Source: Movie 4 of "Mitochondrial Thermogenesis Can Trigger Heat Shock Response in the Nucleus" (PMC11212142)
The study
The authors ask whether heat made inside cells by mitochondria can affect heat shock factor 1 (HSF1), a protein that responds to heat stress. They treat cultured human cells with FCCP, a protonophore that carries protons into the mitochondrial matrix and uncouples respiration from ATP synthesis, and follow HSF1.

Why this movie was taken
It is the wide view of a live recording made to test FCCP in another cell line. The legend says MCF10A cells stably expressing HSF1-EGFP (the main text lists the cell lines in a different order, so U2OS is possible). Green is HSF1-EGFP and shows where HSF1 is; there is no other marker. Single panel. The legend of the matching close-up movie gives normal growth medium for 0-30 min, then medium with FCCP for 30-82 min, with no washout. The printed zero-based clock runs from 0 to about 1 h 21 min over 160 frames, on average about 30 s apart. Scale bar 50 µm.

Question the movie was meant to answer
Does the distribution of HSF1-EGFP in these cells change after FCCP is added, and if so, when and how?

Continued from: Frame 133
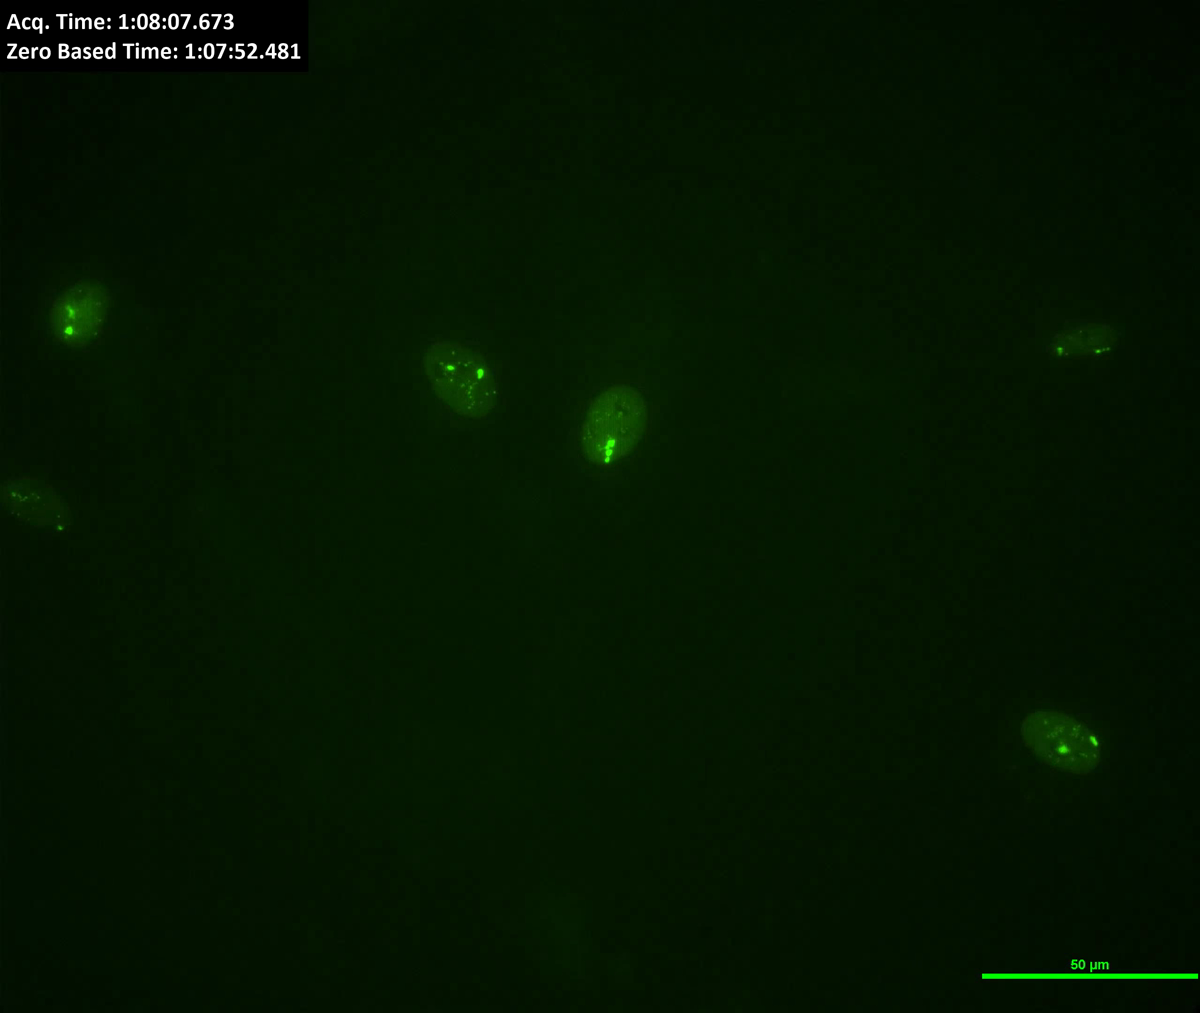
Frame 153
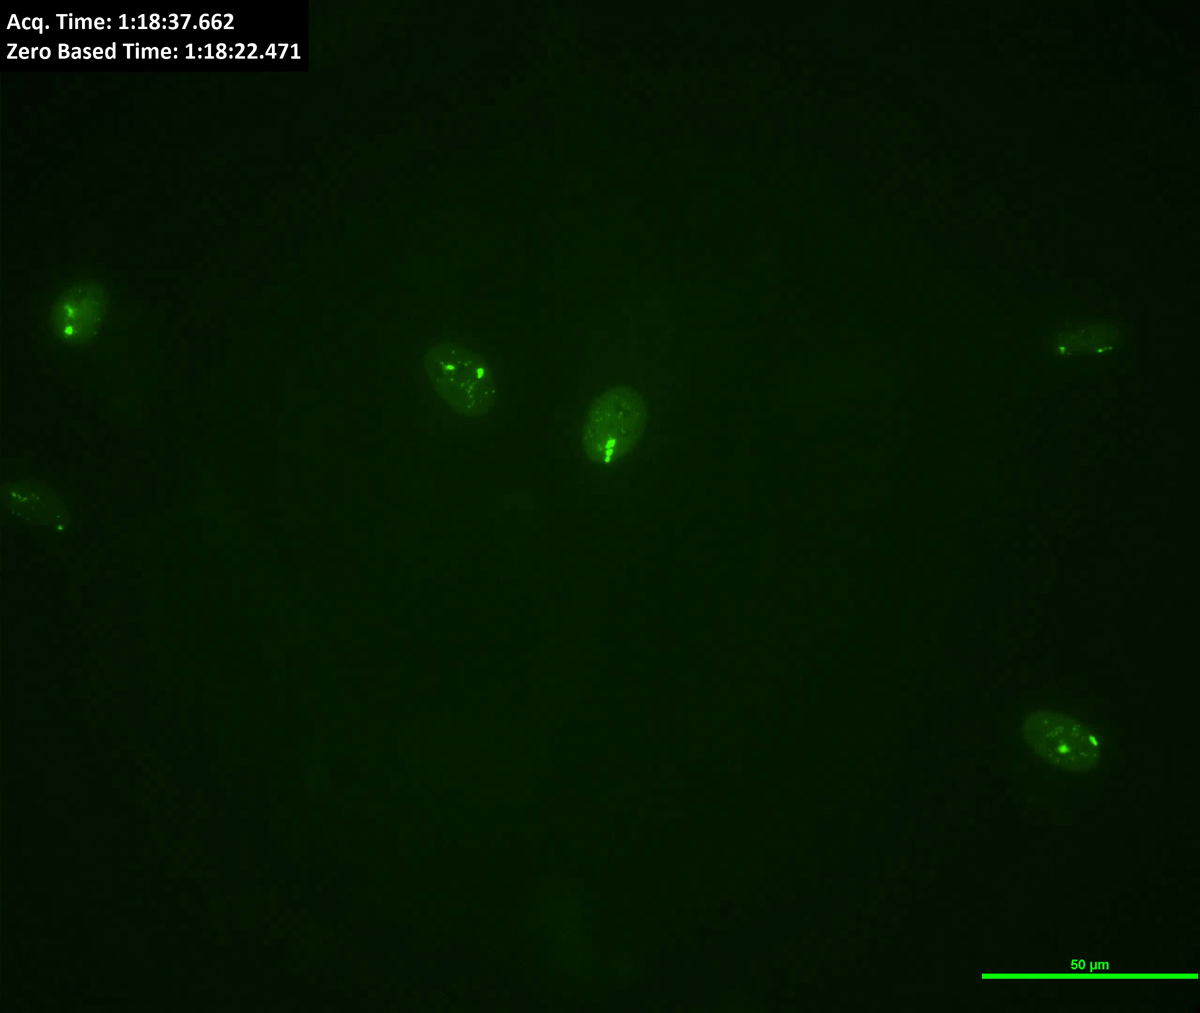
HSF1 stays clustered about 55 minutes after the presumed FCCP addition, and the last slow loading levels off. No stress body fuses or dissolves over these ten and a half minutes. The row in the dimmest left-hand nucleus gains roughly another quarter, mostly before about 1:13, and the lowest nucleus about 8%, while the remaining nuclei change by 5% or less. The nucleoplasm is slightly dimmer while the foci hold or grow, which bleaching could explain without much further recruitment. Recovery has not begun.

The cells themselves have become still. The brighter central and upper left-hand nuclei, which each drifted about 2 µm in some nine minutes of baseline, have slowed progressively since about 30 minutes and now move about 0.2 µm or less. The narrow right-hand nucleus still creeps about 0.5 µm, well under its baseline pace. Uncoupling may have lowered ATP enough to weaken the actomyosin and motor forces that pull on nuclei, although the cells could have settled for other reasons and there is no untreated control here. If so, ATP loss would be a real alternative to heat as the HSF1 trigger.

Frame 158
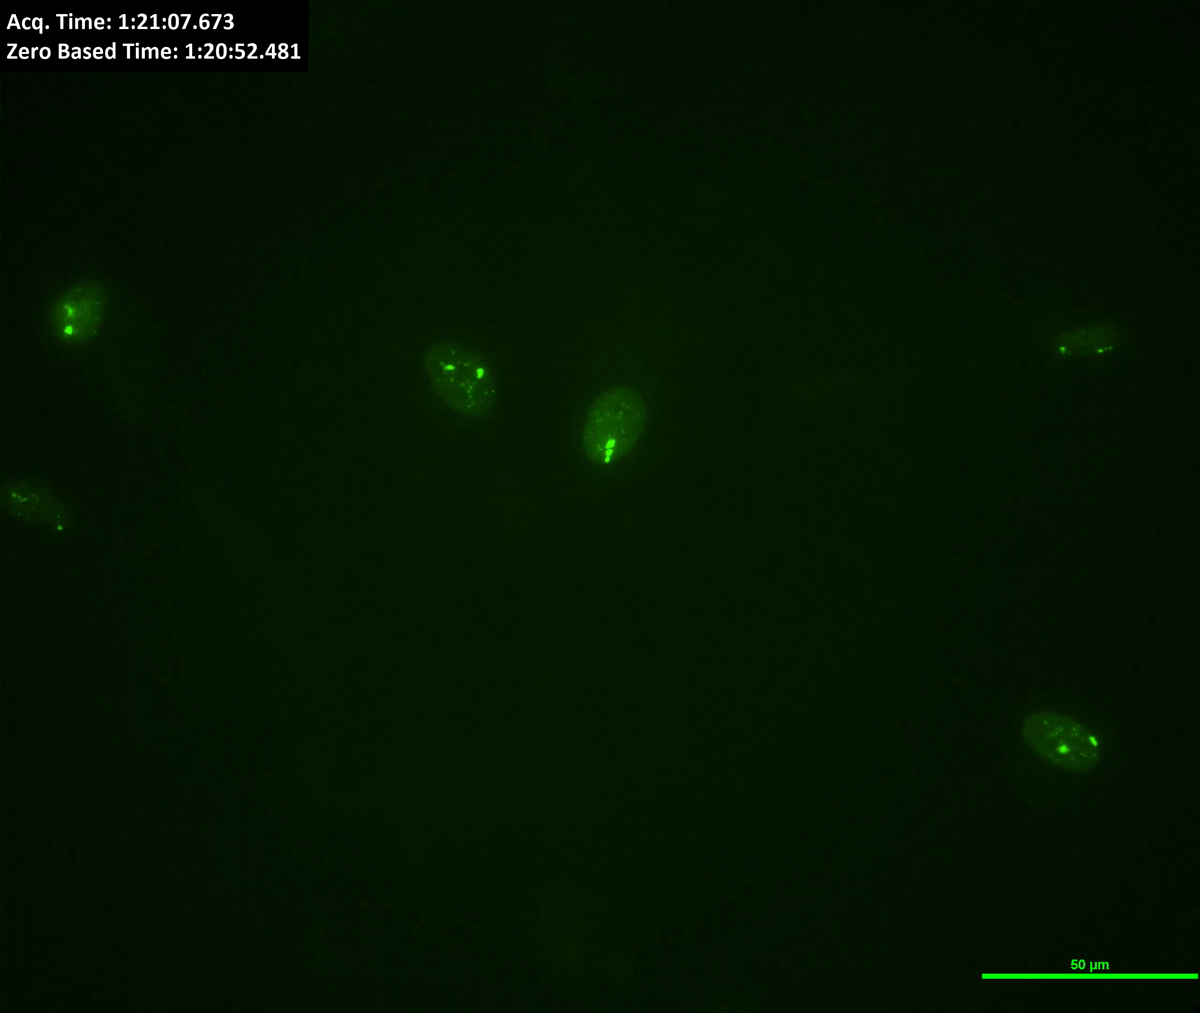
HSF1 ends the recording still clustered, with no visible redistribution over these two and a half minutes. All six nuclei keep their stress bodies at the same sites: the stacked cluster in the brighter central nucleus, its neighbour's two large foci and fine specks, and the row and rim focus in the dimmest left-hand one. The slight darkening of nucleoplasm and surroundings is no larger than the usual flicker. The nuclei also hold position, but this interval is too short to test whether motility has really fallen.

Across the movie, HSF1-EGFP went from an even nucleoplasmic spread to fixed foci in every cell. They appeared about six minutes after the presumed FCCP addition, neared their final level by 50-60 minutes in the brightest nuclei and by about 1:13 in the dimmest, and show no loss about 58 minutes after addition. HSF1 is therefore probably still held on satellite III chromatin by continuing stress. Reversibility is untested here, but in the same study's U2OS recording foci vanish within about 15 minutes of drug-free medium. Without an untreated control or a temperature or ATP readout, heat remains only one possible trigger.

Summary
HSF1 is held inactive in resting cells and, under stress, is known to trimerize, bind heat shock elements and, in human cells, collect on satellite III repeats as nuclear stress bodies. Until about 26:30, HSF1-EGFP spread evenly through six nucleoplasms and was excluded from probable nucleoli. All nuclei jumped together between 22:12 and 23:08 as the background rose, probably when FCCP medium was added. A hint of foci followed at 27:40, with distinct foci at 28:38. They brightened at fixed sites in five nuclei by 34 minutes, and the dimmest nucleus joined near 38:40. The foci neared their final level by 50-60 minutes in the brightest nuclei, but the lowest kept loading past an hour and the dimmest until about 1:13. The pattern then held until 1:21, without visible recovery. The fixed sites suggest HSF1 accumulating on chromatin, although molecules may exchange within minutes, as in heat-shocked HeLa cells (PMC3704536). FCCP could trigger this through heat, ATP loss or acidification.

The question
Yes, the distribution of HSF1 changes, from diffuse nucleoplasm to persistent nuclear foci in all six cells; a diffuse pool remains and no nuclear export is visible. The frames at 0:15 and 23:07 show the even state, 28:38 to 30:08 the onset, 46:37 the response in every nucleus, and 1:21:07 its persistence. The movie answers "whether" and "how" clearly, but "when" only partly. If FCCP arrived near 22-23 minutes, the lag was about six minutes. The companion close-up shows the same pause, jump and background step at that clock time, which supports it, but addition is not marked and the legend's 30 minutes falls after the first foci here. Without a vehicle control, the movie cannot prove that FCCP caused the change, or that heat did.

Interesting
HSF1 fills a few large sites first and many fine specks later, most clearly in the dimmer central nucleus. The order is fairly secure, although dimming nucleoplasm helps reveal specks. The sites may differ in affinity or repeat number; satellite III DNA labelling and photobleaching recovery would test this.

The dimmest nucleus shows foci about ten minutes after the first ones and levels off last. Low HSF1-EGFP may slow assembly or merely delay detection, and one cell cannot decide. Many cells tagged at the endogenous HSF1 gene, with onset plotted against expression, could.

The nucleoplasm loses about 35-45% of its signal in all six nuclei after the presumed addition, against only a few percent in 22 minutes of baseline. It began in the dimmest nucleus before any focus was visible there, so recruitment is not the whole cause. In the study's U2OS recording a similar fall reverses after washout, which argues against bleaching alone; acid quenching of EGFP is a possible addition. A pH sensor or a pH-insensitive tag would test this.

The nuclei slow progressively from about 30 minutes, and the two fastest nearly stop by an hour. This could mean that ATP loss weakens cytoskeletal forces, but confidence is low. Vehicle controls and an ATP sensor, with nuclei tracked in glucose or galactose medium, would test it.

